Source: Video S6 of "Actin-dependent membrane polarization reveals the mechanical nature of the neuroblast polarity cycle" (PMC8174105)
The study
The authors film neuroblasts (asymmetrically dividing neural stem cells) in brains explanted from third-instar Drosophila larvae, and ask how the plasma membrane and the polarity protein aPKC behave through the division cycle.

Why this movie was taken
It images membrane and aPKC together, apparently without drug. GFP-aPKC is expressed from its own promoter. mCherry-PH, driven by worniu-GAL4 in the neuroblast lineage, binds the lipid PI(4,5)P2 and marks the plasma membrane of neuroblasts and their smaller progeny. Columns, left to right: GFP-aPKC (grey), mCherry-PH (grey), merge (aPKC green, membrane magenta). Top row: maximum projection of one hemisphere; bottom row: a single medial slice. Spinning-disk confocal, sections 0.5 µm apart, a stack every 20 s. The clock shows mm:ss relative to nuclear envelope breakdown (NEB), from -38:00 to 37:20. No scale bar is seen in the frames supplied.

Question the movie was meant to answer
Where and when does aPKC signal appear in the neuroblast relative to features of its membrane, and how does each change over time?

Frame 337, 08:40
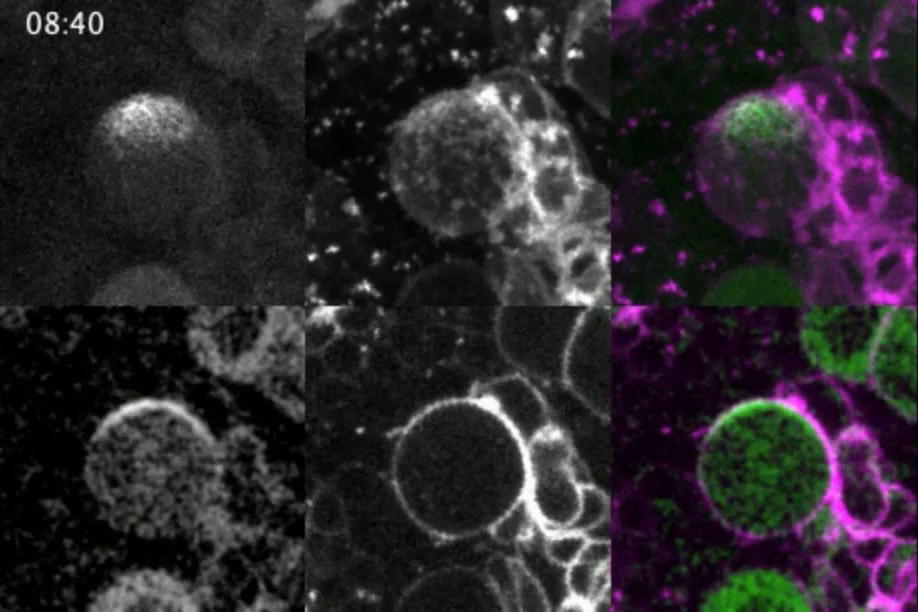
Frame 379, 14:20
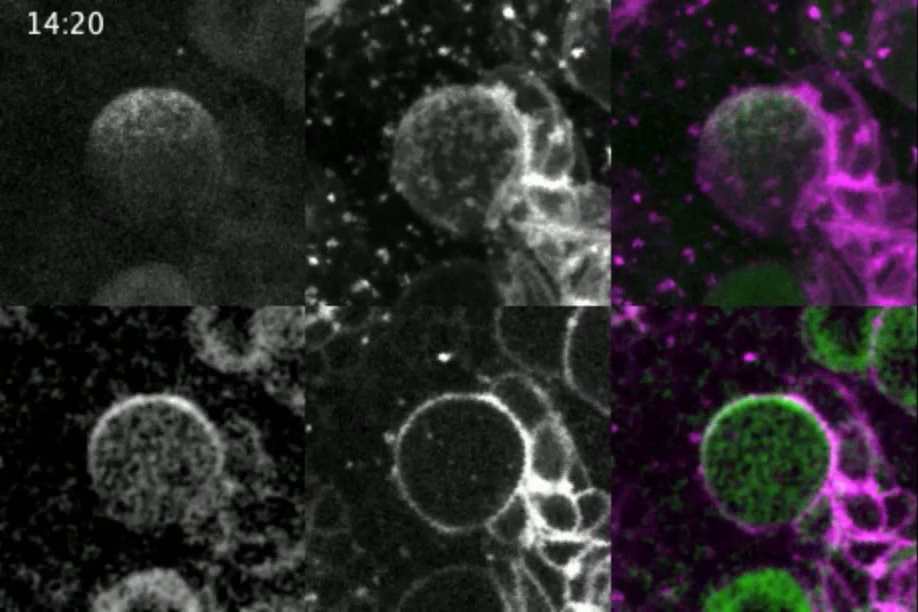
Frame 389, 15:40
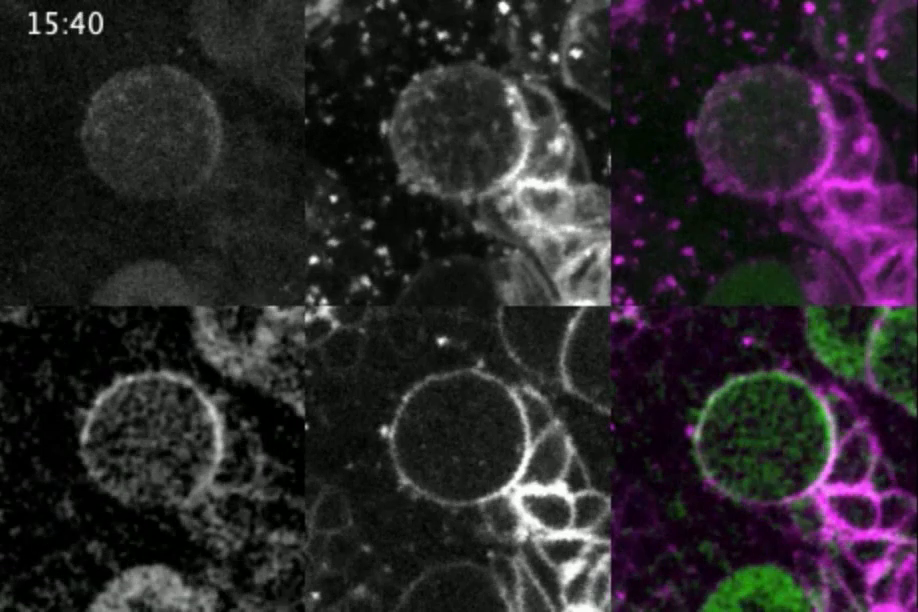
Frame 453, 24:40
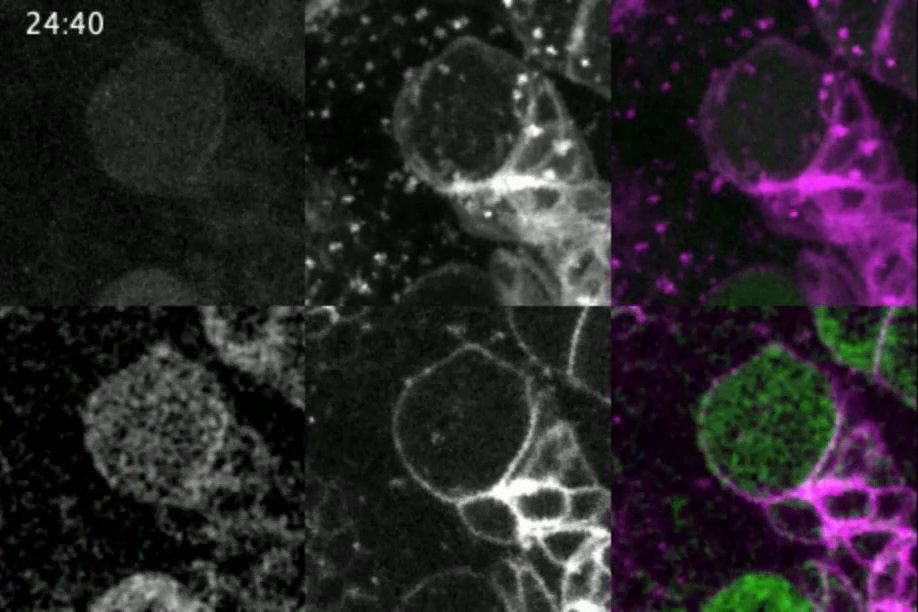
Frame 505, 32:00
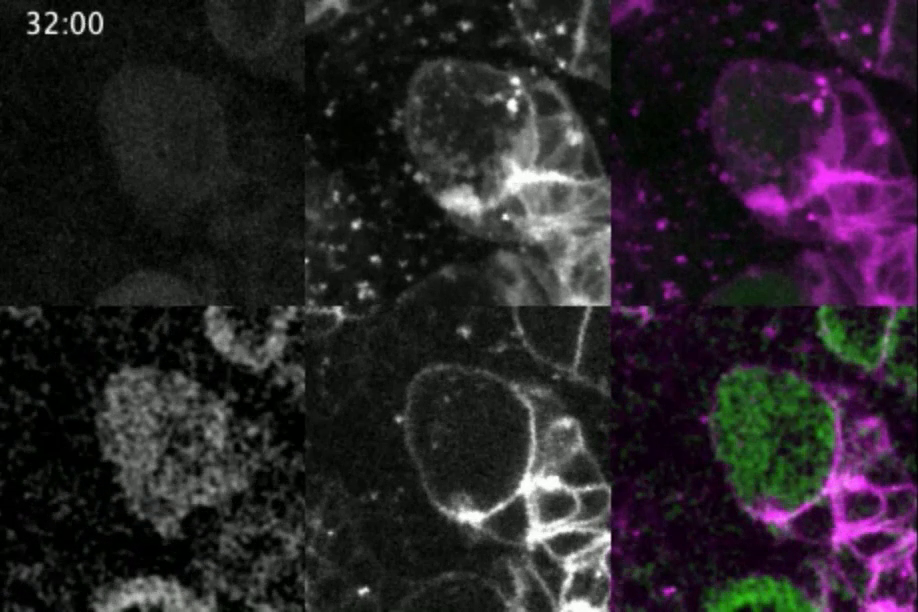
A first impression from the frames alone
A necked protrusion at the former cap draws the whole apical end into a cone. Frames: a PH-outlined, aPKC-containing bump with a neck is present around 20:00, then the apex is a broad cone at 22:20-24:40 and flattens by about 27:00. A simple pressure bleb would sit on a round cell; here the surrounding cortex also tapers toward it. Inference: a polar bleb released during late division, local detachment where the cap membrane had gathered, or a tether pulled by neighbouring cells. Established: polar blebs can relieve pressure during cytokinesis in cultured cells. Its position at the former cap makes the site worth explaining.

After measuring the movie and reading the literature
Short-lived bulge at a stem cell's former pole
In one fly neural stem cell of five followed past cap dispersal, a lobed bulge filled with cell contents pushed out near where the polarity cap had been, about four minutes after the cap began to disperse, collapsed within about four minutes and left that end pointed for several minutes; the cause was not tested.

What speaks against a general claim comes first. The bulge was seen in 1 of 5 neuroblasts followed past cap dispersal or anaphase: this cell, but not S3, S4B, the dim cyclodextrin-treated S7 cell, or the crowded upper-right neuroblast of this movie. Its cause could not be tested, because no actin, myosin, chromatin, laser cut or z-stack is available.

In this one cell the reader's observation holds, with corrections. As the neuroblast leaves mitosis its aPKC cap loosens from about 14:40 and aPKC is all around the cortex by about 16-17 min. In the same minutes the apical edge advances smoothly by about 30 px. That fits published apical expansion after myosin clearing, and it precedes the event.

At 18:20 a small knob appears at the top of the now round cell. It has a neck by 18:40, gains lobes, reaches at least 1.5 cell radii from the centre at about 20:40 (cut by the panel edge), leans toward the neighbouring neuroblast, and collapses by about 22:00. It is continuous with the neuroblast in slice and projection. GFP fills it at about cytoplasmic level with no bright rim, so it is cytoplasm in a membrane bag, not a revived cap. The pointed end is most obvious during and after collapse (apical radius 80-83 px against a median of 70-74), then relaxes. I read the cone mainly as what the bulge leaves behind, although sloping shoulders already flank the neck.

The site lies about 4-31 degrees from the earlier cap axis: one event, no evidence of preference. The same cell made a narrow basal-left lobe in interphase, and another neuroblast has a conical end with a filopodial tuft, so lobes and points belong to the ordinary repertoire.

My best account is a bleb-like protrusion during mitotic exit, perhaps with adhesion holding its tip. Against it, the cone outlasts the bulge with straight sides, and spikes and spreading suggest a possible actin-based protrusion. A rod-like PH structure touching the apex beforehand keeps a tether open. The slow mitosis means light damage cannot be excluded. Outline continuity, a stationary neighbour and agreement of both channels make a separate cell, drift or display effects unlikely.

The paper names blebs in general and shows small ones in Fig 1D. Fig 3C ends before the event and the 3D kymograph line misses it. The nearest result is the large necked protrusion after cytokinesis in Arp2/3-inhibited neuroblasts. What remains new is one apparently drug-free case near the former cap, followed by a cone.

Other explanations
1. Tether or adhesion pulling the pole (about 0.17 as the main cause; plausible contributor to the cone). For: a small PH-positive rod touches the apex at frame 405 before the bulge, bright spots sit at its tip, and the rod lies free of the apex at 433-441; another neuroblast has a cone ending in a filopodial tuft. Against: the bulge is wide and lobed, not a thread, and PH debris is abundant all over the field. Needs laser cutting; not testable here.
2. Active lamellipodium-like protrusion or early interphase shape change (about 0.18). For: spikes and spreading; the same cell in interphase (about -29 to -16 min) makes a narrow basal-left lobe far from the later cap, so lobes are not exclusive to the apical pole. Against: that lobe lasts more than 10 min and lies beside progeny, unlike this one. Needs F-actin imaging; not testable here.
3. Separate cell crossing the plane (about 0.03). Against: continuous outline through growth and resorption, in slice and MIP. The full stack is not available.
4. Drift, stage or display artefact (under 0.02). Against: the neuroblast below stays put and both channels agree.
5. Light damage or an abnormal long mitosis (not exclusive; cannot be excluded). The cap starts to disperse about 14:40 after NEB here, versus about 10:20 in the S7 cell, and the new daughter is not clearly seen in the medial plane.

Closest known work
PMC10331462 (opened, passages), nearest: same cell type and PH marker. Control apical protrusions are 0.7-1 um, filopodia-like, and gone by the end of telophase. Under the Arp2/3 inhibitor CK-666, ectopic myosin after cytokinesis makes a late constriction and a large rounded protrusion whose neck is never seen closing; arp3 loss gives milder forms. Same: a necked rounded protrusion around the end of division. Different and left as new: one case apparently without drug, near the former apical pole, followed by a cone.
PMC5680339 (opened, passages): apical myosin clearing at anaphase permits apical cortical expansion; fits the smooth apical advance at 14:40-18:00. No apical bleb in the passages returned.
PMC8174105 (source, opened): blebs named as ordinary features.
PMC6524966, PMC8641948 and PMC6391022 were seen only as search results, not opened; the last states that blebs are seen during cytokinesis and inflate by cytoplasmic inflow.

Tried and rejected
A circle fit to medial aPKC cytoplasm for absolute area was rejected as noisy (radius jumps of 3-5 px between stacks, and the threshold follows fading); only the tip/radius ratio was kept, with checks by eye and by kymograph. A PH dynamic-programming outline misses the bulge itself and catches progeny membrane at lower right in several frames, so it was used only for the apical sector and cell position, not for volume; its medial area rise (about 13,800 to 16,700 px, frames 421-449) is therefore not interpreted. Failed cytokinesis was considered because no daughter is obvious in the medial slice; the basal taper and faint basal material at frames 382-386 and the dim basal cell by 425-440 neither prove nor exclude an out-of-plane daughter, so no claim is made.

